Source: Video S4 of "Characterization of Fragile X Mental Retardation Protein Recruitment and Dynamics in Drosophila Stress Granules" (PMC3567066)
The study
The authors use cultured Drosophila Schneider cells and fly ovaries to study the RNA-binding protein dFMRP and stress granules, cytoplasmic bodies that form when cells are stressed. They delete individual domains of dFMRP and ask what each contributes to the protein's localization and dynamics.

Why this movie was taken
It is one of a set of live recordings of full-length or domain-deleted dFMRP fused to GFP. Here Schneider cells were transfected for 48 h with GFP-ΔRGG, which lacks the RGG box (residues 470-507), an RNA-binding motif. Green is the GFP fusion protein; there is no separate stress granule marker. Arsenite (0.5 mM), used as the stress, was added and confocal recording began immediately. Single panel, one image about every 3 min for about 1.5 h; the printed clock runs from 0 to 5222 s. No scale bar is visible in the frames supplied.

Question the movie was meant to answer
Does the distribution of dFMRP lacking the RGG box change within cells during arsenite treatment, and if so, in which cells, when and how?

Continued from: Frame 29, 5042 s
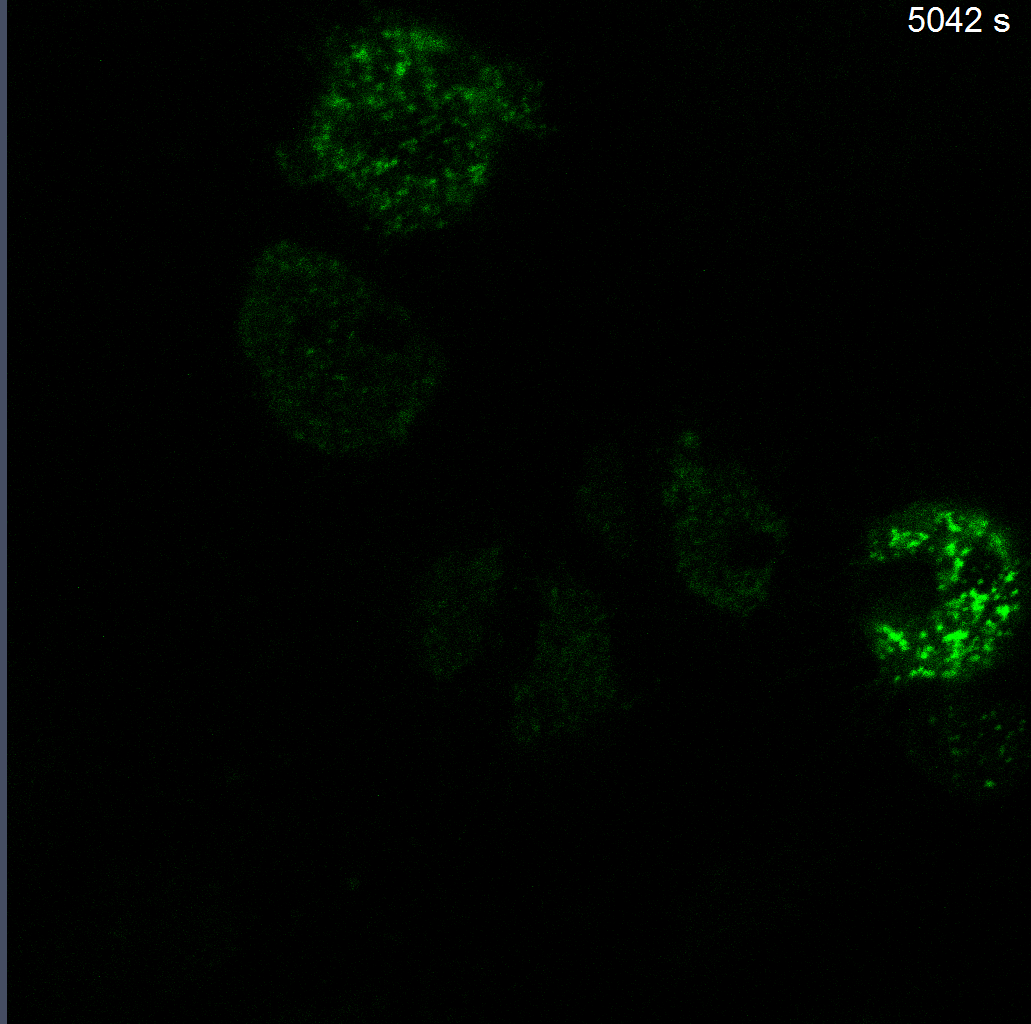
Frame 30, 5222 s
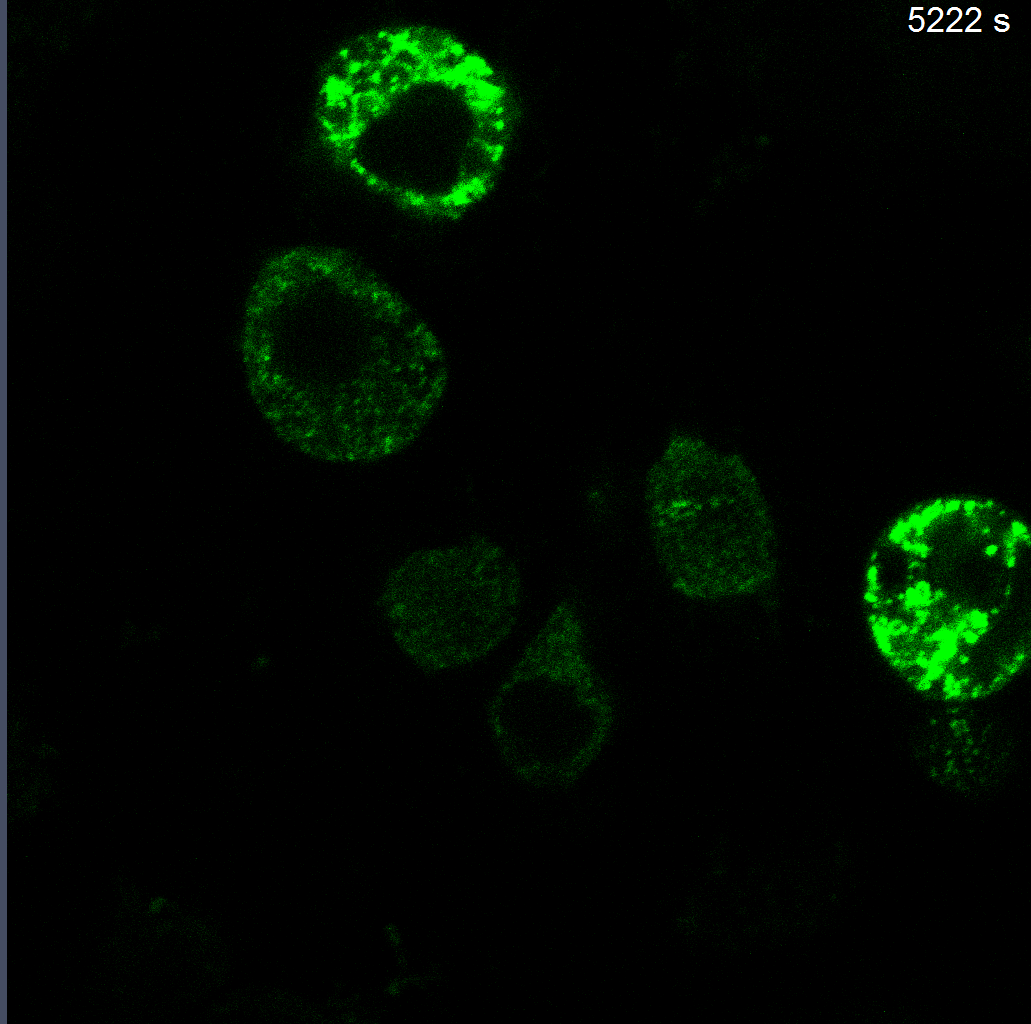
GFP-ΔRGG remains cytoplasmic and granular in the strong expressers after 87 min of arsenite. Within one interval, signal returns in nearly every cell, outlines round up, and dark nuclei reappear in the intermediate cell, the teardrop-shaped cell and the strong expresser beside the intermediate cell. New synthesis or coordinated reassembly could hardly do this in three minutes, so the plane has almost certainly been returned to mid-cell. Whole-cell signal is back within about 10% of its 1440 s level in the intermediate and spiky cells, so the fading was mainly focal loss, with bleaching a minor part at most, and the filled nuclear areas were not nuclear entry.

The formerly spiky cell again shows a short row of puncta, so their earlier disappearance was probably focus too, not dissolution. The intermediate cell keeps fine puncta within persistent haze. The rounded and teardrop-shaped cells hold only faint unevenness and no large granules, now with enough signal to make that convincing. The far strong expresser still has compact clumps with less haze between them than at 0 s, arranged around several rounded granule-free spaces, so its coarsening has lasted, although this slice does not match its earlier ones.

The movie therefore shows no wholesale redistribution of ΔRGG. Granules are most abundant in the two strongest expressers, yet two dim cells also hold puncta, so protein level is not the whole explanation.

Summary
DFMRP is an RNA-binding translational repressor that travels in cytoplasmic mRNPs. In other work, arsenite stalls initiation, and the released mRNPs condense with such proteins into stress granules. Here GFP-ΔRGG stays cytoplasmic, with dark nuclei wherever the slice passes through mid-cell. At 0 s the two strongest expressers already hold crowded granules, an intermediate cell is finely grained, and two weak cells are diffuse. From 0 to 1440 s every cell brightens, including the diffuse ones, and nuclear profiles shrink in several, so focus is probably already shifting. Against that background only the far strong expresser, whose nucleus is off-centre, clearly condenses: haze between its clumps falls as the clumps coarsen. The intermediate cell's puncta sharpen while its haze does not thin. From about 2161 to 5042 s nuclear areas fill and signal then fades, largely because the focal plane moves, probably toward the substrate. At 5222 s mid-cell outlines return, and five of the six main cells match 1260-1440 s best. Over those 63 minutes granules persist, the weak cells gain no large granules, and the intermediate cell's puncta do not increase. The far cell does not match any earlier slice well, but its clumps remain compact.

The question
Mostly answered for these cells. ΔRGG does not redistribute wholesale. The clearest change is early coarsening in one strong expresser, visible from 180-720 s and still present at 5222 s; the intermediate cell changes slightly, and the other strong expresser brightens without changing texture. The rounded and teardrop-shaped cells form no large granules by 0, 1440 or 5222 s. The set's other recordings give a useful contrast. With full-length dFMRP, two moderately bright, finely textured cells form large separate granules within 24 min. With ΔPP, initially near-diffuse cells become clearly punctate over a similar time. With ΔKH, most cells change little. ΔRGG looks closer to ΔKH in this respect, which is compatible with weaker recruitment, but each recording covers only a few cells of differing expression. Granules at 0 s show that the RGG box is not needed to enter some cytoplasmic assemblies. Without a stress granule marker or an untreated control, we cannot say which of these are stress granules.

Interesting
1. Granularity only partly follows expression. The strongest expressers are the most granular, but two dim cells hold puncta while similarly weak ones are diffuse. A concentration threshold could explain the first; unstressed fly cells overexpressing wild-type FMRP do form granules, and a threshold has been proposed there (PMC8903291). Cell-to-cell differences in RNA or endogenous dFMRP could explain the rest. Moderately sure of the pattern, unsure of the cause. Titrate an inducible promoter, with and without arsenite, alongside an endogenous stress granule marker.

2. The large clumps in the strong expresser beside the intermediate cell keep almost the same arrangement between 1440 and 5222 s. They may be tethered, crowded or gel-like. Sure of the persistence, unsure of the material state. Test with FRAP, faster z-stacks, and cycloheximide, which should dissolve canonical stress granules.

3. The far strong expresser goes from one main nuclear-like space at 0 s, with a few small gaps, to several large, rounded, granule-free spaces by 5222 s. One appears by 1440 s beside a nucleus still in view. Vacuoles may be growing under arsenite or overexpression and pushing the granules together, or the nucleus may be deforming. Low confidence, because this cell's slice differs at the end. Image DNA, lysosome and ER markers in three dimensions, with an unstressed control.

